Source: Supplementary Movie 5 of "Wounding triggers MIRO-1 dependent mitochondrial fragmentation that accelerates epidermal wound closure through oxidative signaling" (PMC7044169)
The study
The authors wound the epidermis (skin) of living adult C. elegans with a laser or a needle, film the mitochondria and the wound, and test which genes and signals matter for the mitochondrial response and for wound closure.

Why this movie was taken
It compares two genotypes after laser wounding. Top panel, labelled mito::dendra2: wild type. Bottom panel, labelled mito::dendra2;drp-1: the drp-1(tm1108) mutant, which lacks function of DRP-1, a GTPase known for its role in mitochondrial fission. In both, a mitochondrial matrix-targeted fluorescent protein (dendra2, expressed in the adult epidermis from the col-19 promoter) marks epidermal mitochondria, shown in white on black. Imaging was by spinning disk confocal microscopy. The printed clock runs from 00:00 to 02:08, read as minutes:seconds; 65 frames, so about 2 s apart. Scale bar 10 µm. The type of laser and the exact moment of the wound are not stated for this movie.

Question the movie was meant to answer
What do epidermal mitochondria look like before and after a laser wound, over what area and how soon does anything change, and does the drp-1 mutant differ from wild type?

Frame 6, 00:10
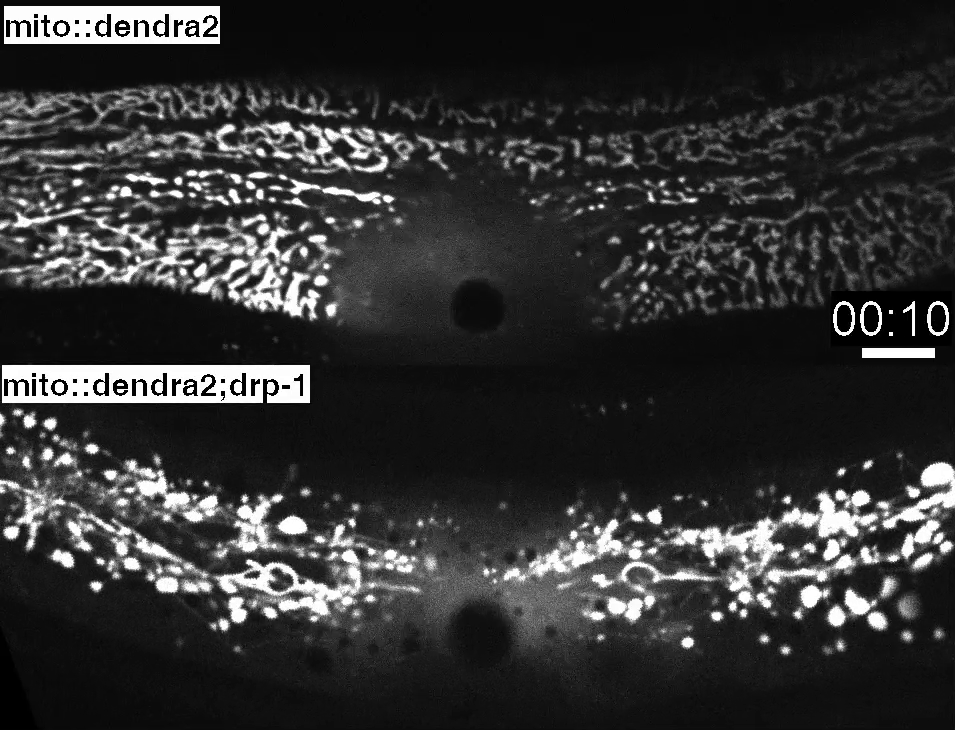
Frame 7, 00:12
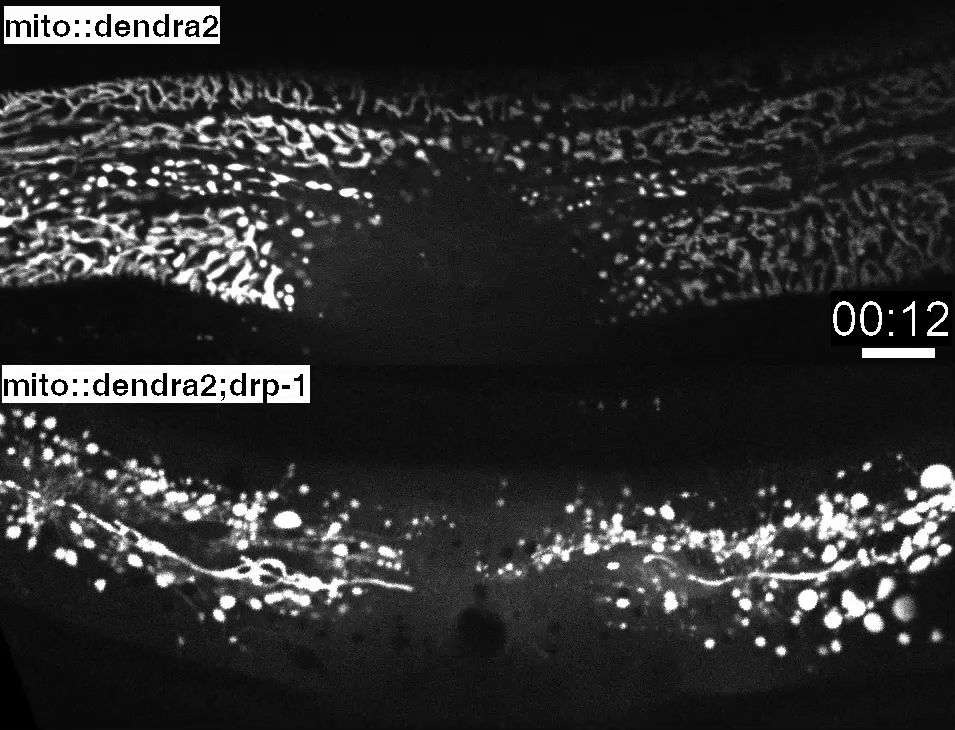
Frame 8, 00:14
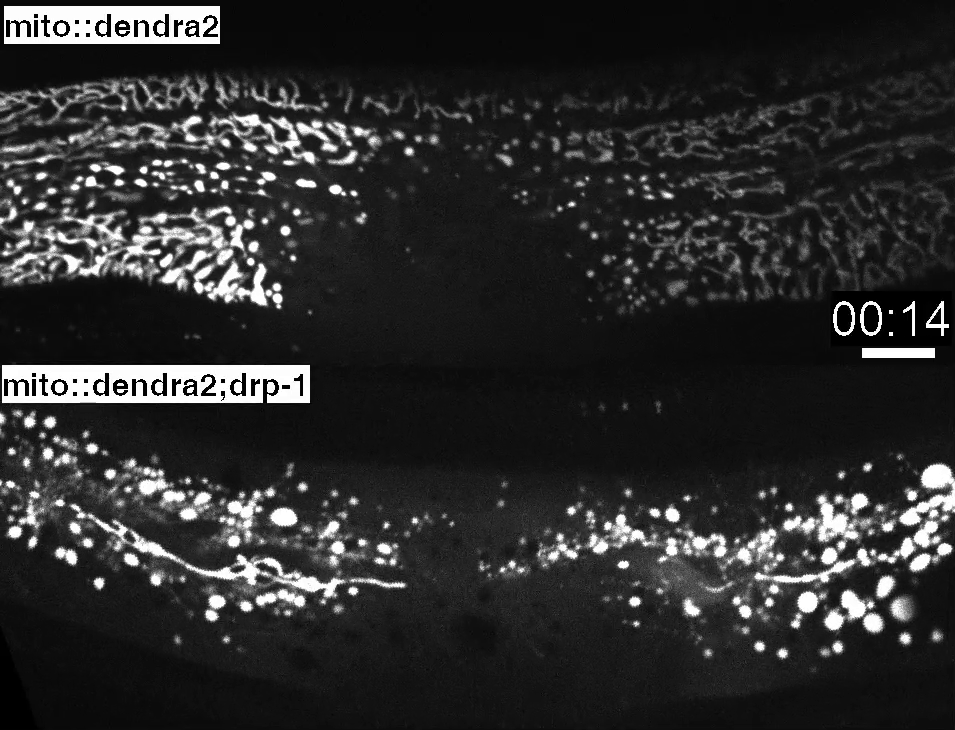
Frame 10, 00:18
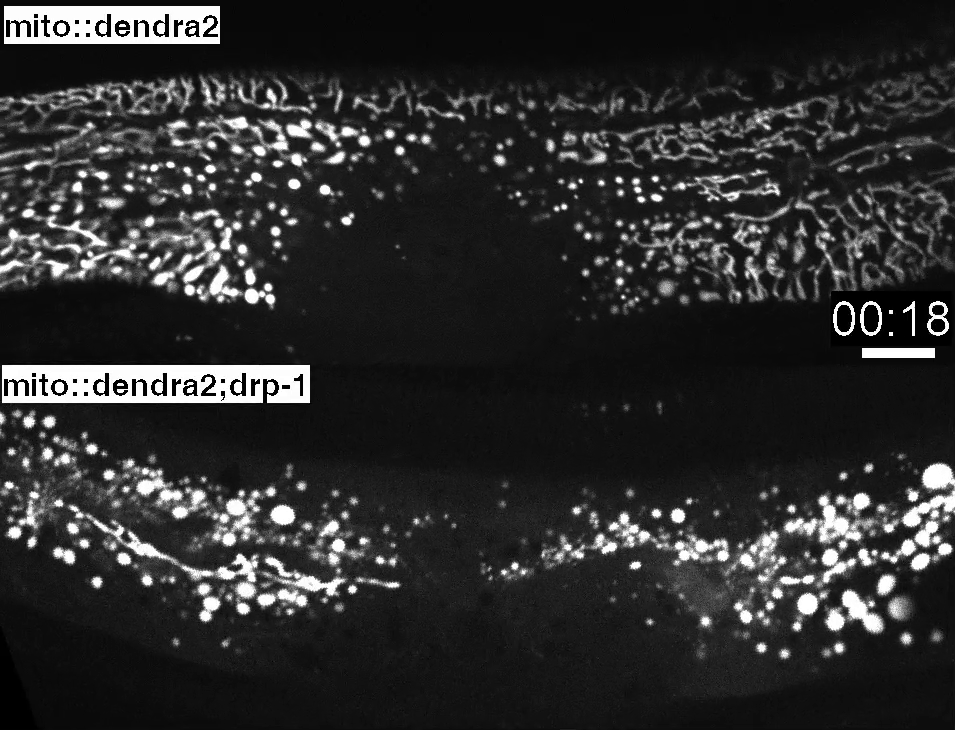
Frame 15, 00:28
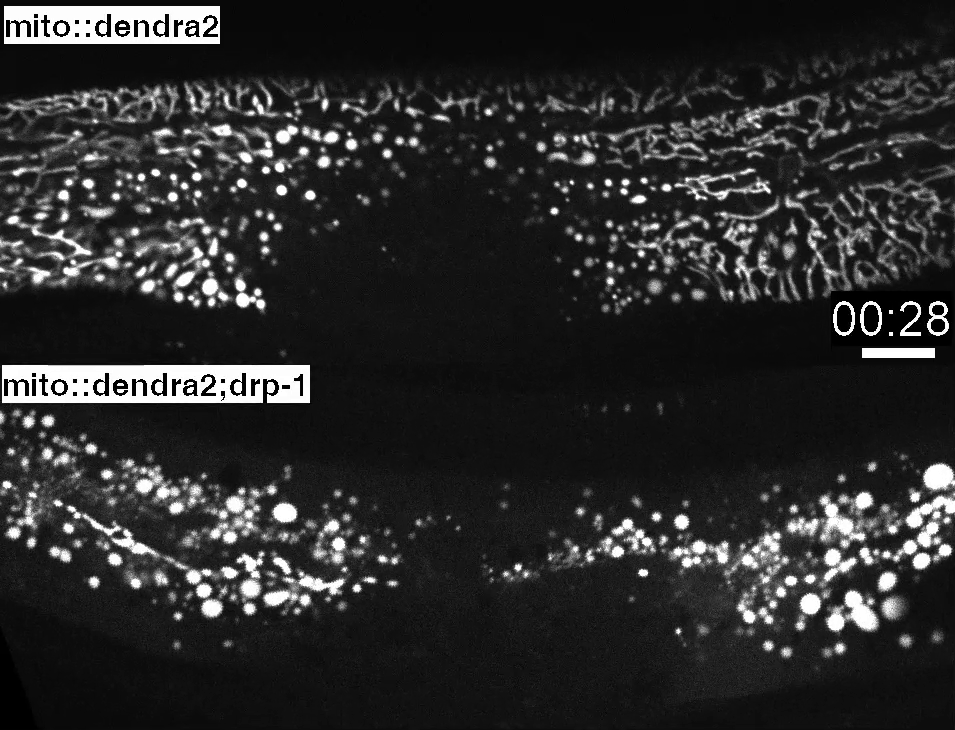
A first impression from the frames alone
DRP-1-independent breakup of one tubule starts at distant and scattered sites, not in order from the wound. Frames: the tubule is cut at 00:10 but its cut arm stays a smooth rod up to the wound edge until about 00:18. The far end of that arm, about 60 µm away, is already spots at 00:12-00:14. The opposite arm beads at 00:14-00:18, and the middle of the first arm beads last, by 00:44. A simple wave or a dose falling with distance predicts the reverse order. Inference: local tubule diameter, membrane tension, attachment or calcium uptake may set the threshold, with thin parts pearling first.

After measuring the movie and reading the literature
Wounded mitochondria bead out of distance order
After a laser wound in the skin of one worm lacking the fission protein DRP-1, one side of a long mitochondrial strand broke into beads about 60 µm away before it broke nearer the cut, so distance from the wound alone did not set the order there.

Mitochondria in worm skin turn from tubes into beads seconds after a wound, and the source paper shows this does not need the fission protein DRP-1. Does one long strand in the drp-1 mutant break in order from the wound? In the one arm that can be followed throughout, it does not. The cause is untested: calcium, tension, cell borders and depth were not imaged, and there is one drp-1 animal.

On the left arm the far tip, 54-62 µm from the laser hole, breaks at frames 7-9, or 2-6 s after the wound first appears. The cut arm is a smooth rod until frame 10 and beads at about 11-14 by eye. The stretch at 32-51 µm breaks between frames 9 and 21. The loops at 18-30 µm mostly score as early, though tracing there is poor. So breakup is scattered, with the far tip among the first, not a clean reverse wave. Focus loss is contradicted: tip brightness is unchanged while its unevenness nearly doubles, and neighbours stay sharp. The right arm is irregular where it can be scored; its near stretch leaves focus.

The wild-type panel gives mixed support. On its left, the midline network is largely beaded by frame 7 while a piece at x 300-360 is still a rod and the strip below is tubular. But the piece still nearer the cut is already scored as beaded, nearer parts led at frame 6, and the right midline runs outward. None of four other movies shows distant-first order; Movie 1 spreads outward.

What sets the delay? Over 27 non-independent segments, break time does not follow distance (rho 0.04) but follows integrated brightness, a stand-in for calibre or number of strands (rho 0.52, p=0.005). Without the far tip these become 0.40 (p=0.06) and 0.37 (p=0.09), so both results rest on it. Apparent width is not significant, and the narrow cut arm outlasts most of the equally narrow tip, so 'thin parts first' is only partly supported. Protection of cut, slack ends has one clear case, one partial and one against. The midline may belong to seam cells, but no marker shows this, and the strand may be more than one mitochondrion.

The paper reports farthest extent and end states; I found no order or timing along a tubule. The nearest paper opened is a review of pearling within seconds, independent of fission machinery; beading without Drp1 under imaging light is also known. What remains new is the order along one strand. A test needs many drp-1 strands with a seam marker, calcium sensors and z-stacks.

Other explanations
Different cells (about 25%, can coexist): the wild-type midline and the drp-1 strand may lie in the seam, separate from hyp7. For: strip-wise timing contrast in wild type; the paper says seam cells fragment too. Against: does not explain order within one strand; no junction marker here.
Separate mitochondria lying end to end (about 12% as sole cause): thin strand and thick bundle may not share a matrix. For: visible junction at x~75-80. Not testable without photoconversion.
Outward wave or dose falling with distance as the only control (about 5% for the left drp-1 arm): contradicted there. It fits Movie 1, the wild-type right midline and wild-type hyp7, and likely contributes in general.
Far end merely left focus (about 3%): contradicted by conserved brightness, sharp neighbours and stable beads.
Imaging light alone (about 1%): no change over five pre-wound frames.
Stray UV or a pressure jolt as the fast trigger: not excluded; it changes what arrives early, not the order.

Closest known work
Nearest opened: PMC13627768 (2026 review of mitochondrial pearling; passages): beading within seconds, driven by calcium, osmotic load and tension, independent of canonical fission. What is left as new: the order of beading along one strand in a wounded tissue, not following distance, in one drp-1 arm. The review says larger radius favours instability, which does not support a simple thin-first rule. It cites Landoni et al. 2026, Sturm et al. 2025 and Goldstein et al. 1996, which I did not open and which could already report such ordering.
PMC7044169 (source; opened): same movie and DRP-1 independence; extent, not order.
PMC11853634 (opened, passages): Drp1-depleted fibroblasts form pearl-necklace mitochondria, mostly at the cell periphery, within seconds to about 20 s of imaging light. Differs: cultured cells, no wound.
PMC10998583 (abstract opening only): tensile force breaks thin mitochondrial tails, but needs DRP1.
Nemani et al. (MiST), as cited in the source; not opened.

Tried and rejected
Defocus of the far tip: rejected. Imaging-light beading: rejected by stable f1-5. Thin-first by apparent width: not supported (rho 0.21); width is near the optical limit and fails on loops and blobs. Protected cut ends: not supported overall (1 clear, 1 partial, 1 against). Distant-first as a general rule: not supported (0 of 4 other movies). Right drp-1 arm at x<760 (leaves focus) and x>905 (blobs) left out of the pooled test; with them that arm alone gives rho 0.80 outward. The loop region at 18-30 µm on the left was kept in the pooled test although its tracing is poor. Patch displacement in drp-1 near the wound is unreliable after f8. Movie 9 midline at 5 s too coarse to score.

